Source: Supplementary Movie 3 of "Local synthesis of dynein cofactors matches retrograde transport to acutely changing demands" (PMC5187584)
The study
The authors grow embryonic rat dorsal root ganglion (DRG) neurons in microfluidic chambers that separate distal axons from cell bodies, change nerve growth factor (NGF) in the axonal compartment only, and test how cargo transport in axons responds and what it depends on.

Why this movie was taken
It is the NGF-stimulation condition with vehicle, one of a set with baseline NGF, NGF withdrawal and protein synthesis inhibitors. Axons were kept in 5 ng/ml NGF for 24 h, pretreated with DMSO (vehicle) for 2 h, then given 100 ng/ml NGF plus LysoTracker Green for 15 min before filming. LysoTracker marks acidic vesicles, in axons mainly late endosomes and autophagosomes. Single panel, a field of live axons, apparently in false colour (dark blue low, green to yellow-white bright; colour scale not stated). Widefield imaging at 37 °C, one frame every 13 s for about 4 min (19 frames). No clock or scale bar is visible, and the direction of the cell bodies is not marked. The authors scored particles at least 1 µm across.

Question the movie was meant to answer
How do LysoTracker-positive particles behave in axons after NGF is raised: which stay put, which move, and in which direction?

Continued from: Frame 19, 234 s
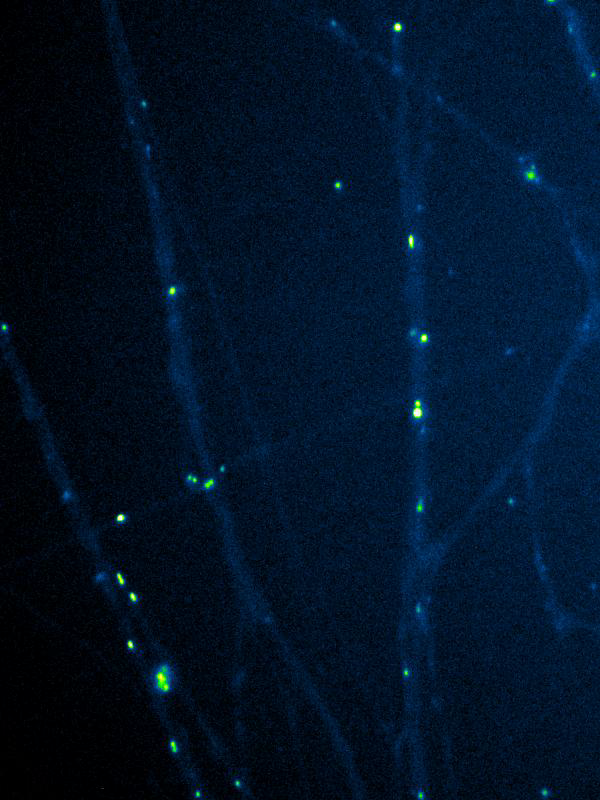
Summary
These sensory axons hold acidic organelles, probably late endosomes and autophagosomes, that dynein and kinesins are known to move along microtubules. Throughout the 234 s, most stay parked or creep while a minority make fast, directed runs, as expected of motor transport rather than diffusion. By 39 s, one organelle has run along a thin connecting neurite and stopped near a neurite crossing; it stays there until 156 s, then creeps onward and steps again at the end. By 52 s, another has joined a stationary pair, where organelles cluster without clear fusion. From 104 to 169 s, an organelle leaves the parked cargo of the central bundle along a flanking neurite, slowing briefly, then speeding up from 117 to 156 s. From 169 to 208 s, bright tandem cargo runs past the packed group, nearly stalls, then slips back slightly by 234 s. That group rearranges throughout with no visible export. In the last frames, bright cargo also runs along the central bundle toward its parked pair and along the connecting neurite.

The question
The movie answers partly. Staying put is clear: the brightest central-bundle organelles and the packed group hold their places in the 0, 65, 117, 182 and 234 s frames, although one of those parked organelles loses part of its signal after 156 s while its neighbours do not. Moving is clear too: the flanking-neurite organelle (104–169 s), the tandem cargo (169–208 s) and the elongated central organelle (221–234 s) cover long distances. Runs go both ways across the field, and bright cargo can be either parked or mobile. Whether these runs are retrograde cannot be read, because the soma's direction is unmarked and 13 s gaps leave some identities uncertain. In this field about 82% of the brighter acidic spots have a match within about a diameter one frame later, against about 88% in the baseline movie, 86% after NGF withdrawal and 93% with NGF plus anisomycin. With one field per condition, differing in crowding and focus, this cannot show an NGF effect.

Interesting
First, the packed organelles shuffle within a rounded, dimmer body while other cargo passes. This could be a swelling where organelles are trapped, perhaps by local microtubule loss, or one large multipart compartment. I am confident they persist, but not why. Electron microscopy of the same site, or live tubulin and membrane labels, would separate these.

Second, the tandem cargo keeps its two-lobed shape through running, stalling and slipping back. Two tethered organelles or one elongated organelle could do this; I am moderately sure it travels as a unit. Faster super-resolution imaging with LC3 and Rab7 markers would test it.

Third, organelles stop and gather where the thin connecting neurite crosses others, beside one thin neurite and at the trio's bundle, staying distinct for minutes. Yet faint cargo on the same neurite seems to pass the central bundle without stopping there, so crossings may be local traps only for some cargo; with so few cases this is a guess. Mapping pauses against microtubule ends and crossings in many axons, with two-colour labelling to detect content mixing, would test both trapping and fusion.

